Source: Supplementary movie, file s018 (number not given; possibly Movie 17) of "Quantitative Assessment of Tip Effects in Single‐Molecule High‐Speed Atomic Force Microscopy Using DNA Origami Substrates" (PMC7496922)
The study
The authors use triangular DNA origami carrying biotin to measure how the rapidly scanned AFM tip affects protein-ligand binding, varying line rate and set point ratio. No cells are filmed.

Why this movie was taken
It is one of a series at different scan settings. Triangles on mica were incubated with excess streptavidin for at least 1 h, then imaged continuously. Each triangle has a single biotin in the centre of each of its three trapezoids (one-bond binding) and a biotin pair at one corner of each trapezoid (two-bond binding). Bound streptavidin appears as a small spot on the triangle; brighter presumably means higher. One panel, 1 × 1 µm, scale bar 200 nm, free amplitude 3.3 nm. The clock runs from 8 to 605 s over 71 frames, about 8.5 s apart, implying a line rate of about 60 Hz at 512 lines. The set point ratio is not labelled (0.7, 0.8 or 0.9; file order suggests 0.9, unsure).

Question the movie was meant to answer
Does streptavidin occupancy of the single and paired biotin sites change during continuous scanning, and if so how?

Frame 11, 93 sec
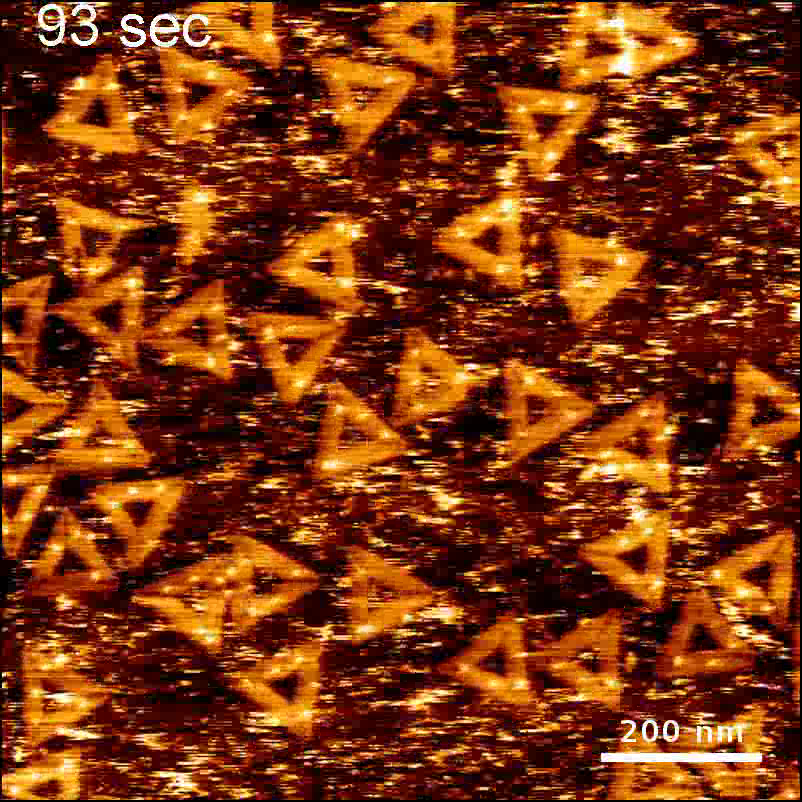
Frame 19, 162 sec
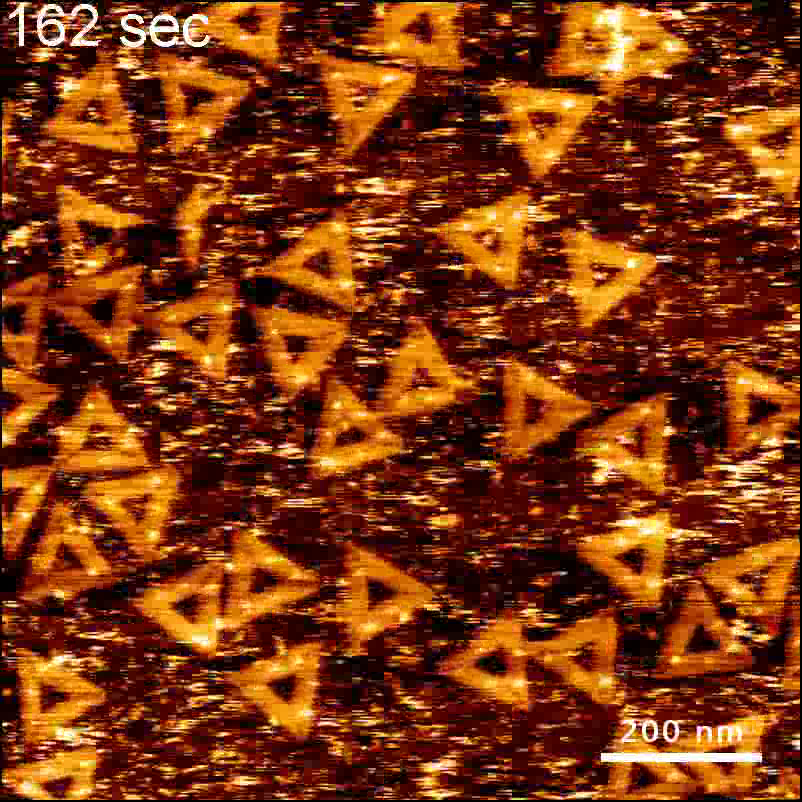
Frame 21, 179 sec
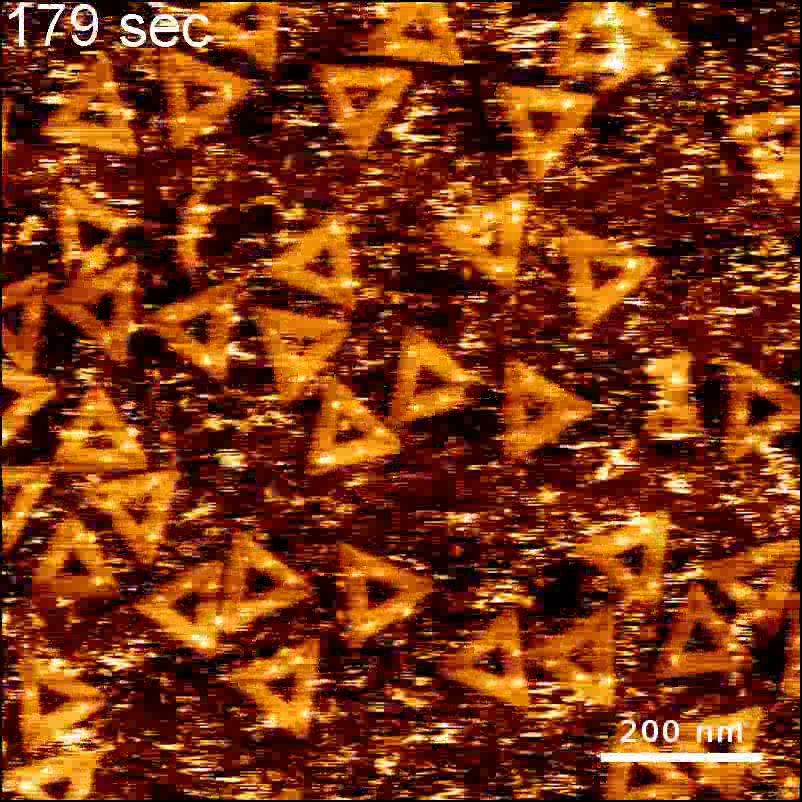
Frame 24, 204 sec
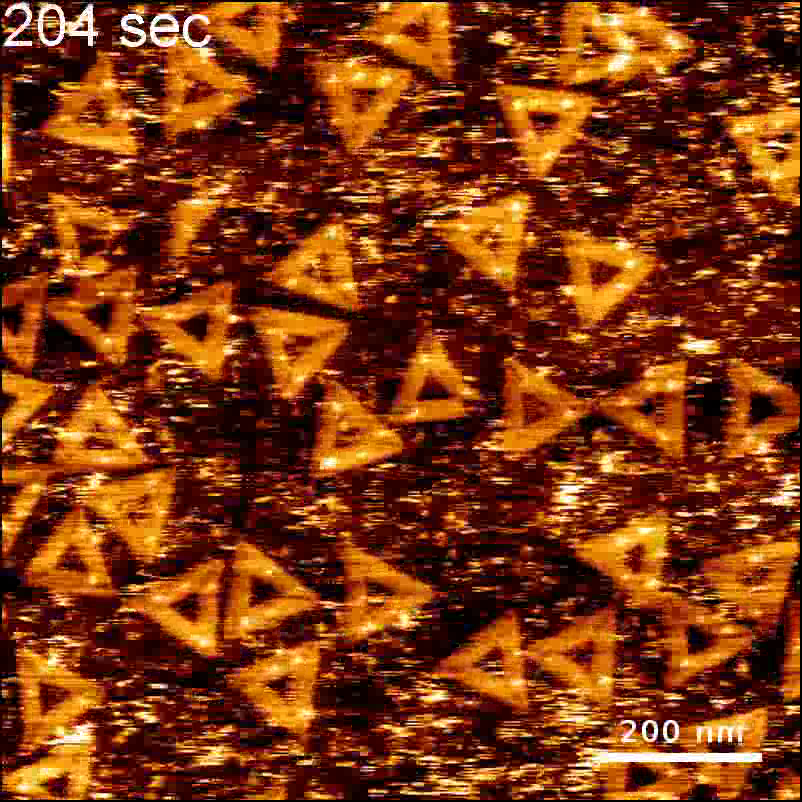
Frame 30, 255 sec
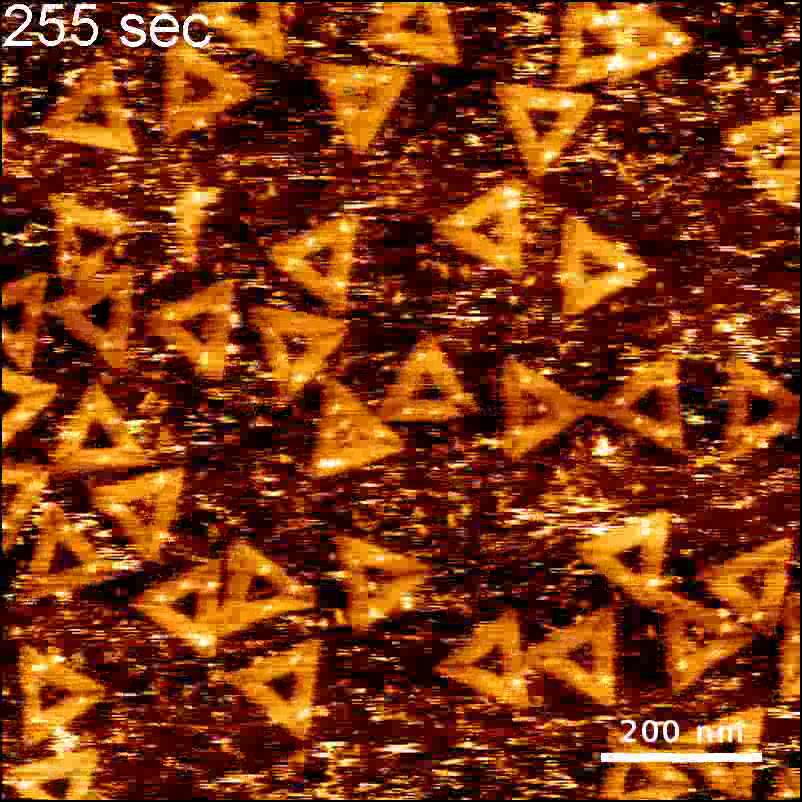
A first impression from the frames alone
Whole origami collapse into compact bodies and apparently reopen as complete triangles. Seen: the triangle right of centre is a compact waisted bar at 179 s and a complete triangle with an open hole by 187-196 s. The top triangle does the same more slowly: compact at 562-571 s, part-open at 580 s, three sides from 588 s. Inference: the trapezoids fold at flexible corner joins and respread on mica. This would be a reversible failure mode that removes all six biotin sites from view and could be miscounted as unbinding. The intermediate at 580 s makes simple replacement less likely for the second event, but does not exclude it.

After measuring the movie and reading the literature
Scanned DNA triangle partly folds and reopens
In one microscope movie, two flat DNA triangles came loose in the middle of an image and soon lay flat again nearby as triangles; one of the two was measurably smaller and taller in between, as if a corner had folded over, while the other may only have been dragged.

A flat DNA origami triangle is three trapezoids joined at seams and held to mica by magnesium. The first reader saw two such triangles become compact and then triangular again. Both changes of outline are there, but only one of the two is measurably compact. What could not be tested comes first: there is no scan with the tip off, no raw height, and no marked origami, so cause, mechanism and identity are inferred.

In the first case the triangle is intact through frame 19. In frame 20 its lower rows are in place while its upper part has gone, and the row-by-row match breaks at one height. Frame 21 shows a waisted bar, shifted, with a bright streak at its edge; frame 22 shows a holed triangle there. The bar's area, 3054 px2, lies within earlier scatter, and the summed brightness afterwards is about 17% lower in a different mask. A triangle imaged while being dragged explains this about as well as folding, and replacement is not excluded.

The second case is stronger. The cut comes in frame 65. Frames 66 and 67 show the same body, with one full corner and another missing under a bright edge. Its area is 20% smaller than before and its volume proxy is unchanged (1885 against 1996 +/- 183 before and 2053 +/- 76 after). None of 34 earlier frame pairs is as small at five of six settings, two are at the sixth. In frame 68 the missing corner is back. A corner folded over and then flattened would give this. It is a partial fold, not collapse of the whole, and the triangle ends turned and brighter than before, so recovery is not shown to be complete.

Both changes begin in a row crossing the object, which makes the passing tip the likely cause. Of four other movies, one (70 Hz) has a folded body that jumps mid-image and then looks more open, but its measured sizes overlap those of an ordinary triangle. The other three gave no clear event. Folding is not always undone: a bar at upper left of the main movie never opens.

The paper text read does not describe origami folding. Fig. S1 prints only the first and last images, and identifies this movie as set point ratio 0.7; several other figures were not viewed. Nearest known is the remark that weakly adsorbed origami are open to manipulation. What remains new is one fold-and-reopen sequence. Whether it touched the published counts is unknown.

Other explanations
1. Triangle imaged while sliding or rotating, giving a false outline: A 0.4 (one frame, edge streak, normal area); B 0.1 (two successive images agree).
2. Old triangle leaves and another lands: A 0.15 (summed brightness about 17% lower afterwards, masks differ; a turned or shifted triangle); B 0.08 (turned and brighter afterwards, but volume kept and the body overlaps the old place at once). Unbound origami were washed off before imaging, which speaks against it without excluding it.
3. Tearing with loss of part: A 0.05, B <0.05.
4. Display or splice artefact: <0.02; neighbouring triangles stay in place.
5. Folding or release without the tip: about 0.1 as a cause in either event; not separable here.

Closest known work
Nearest opened: PMC8399889 (passages), same group and triangle. It says an insufficient Mg level gives highly mobile origami 'susceptible to post-adsorption manipulation', and sorts intact from damaged triangles. Same: weakly held origami can be moved after adsorption. Left as new: a time series in which one triangle becomes compact and regains its outline.
PMC11475364 (passages): tip-induced streptavidin loss on rectangular origami; no folding in the passages read.
PMC4560778 (passages): whole origami moving and rejoining on a lipid bilayer by HS-AFM; no folding in the passages read.
PMC12643347 (passages): up/down landing on mica; no live folding in the passages read.
PMC12058615 (not opened, abstract only): HS-AFM of origami lattices on mica.

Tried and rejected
Flip test by streptavidin spot pattern: too few spots in the median images, unanswered. Event A volume after reopening: threshold splits the dim sides (1003-3118 px2), so the test failed. Opening at 70 Hz by area and volume: not decisive. Automatic search for local changes: both events among its top three hits, but hundreds of weaker hits in each movie are mostly noise, so no event rate is given. The number of triangles watched was not counted. Counter-case: a bar at upper left of the main movie stays compact to the end, and in the 50 Hz movie a deformed body also stays deformed. The claim that all six biotin sites vanish was dropped.

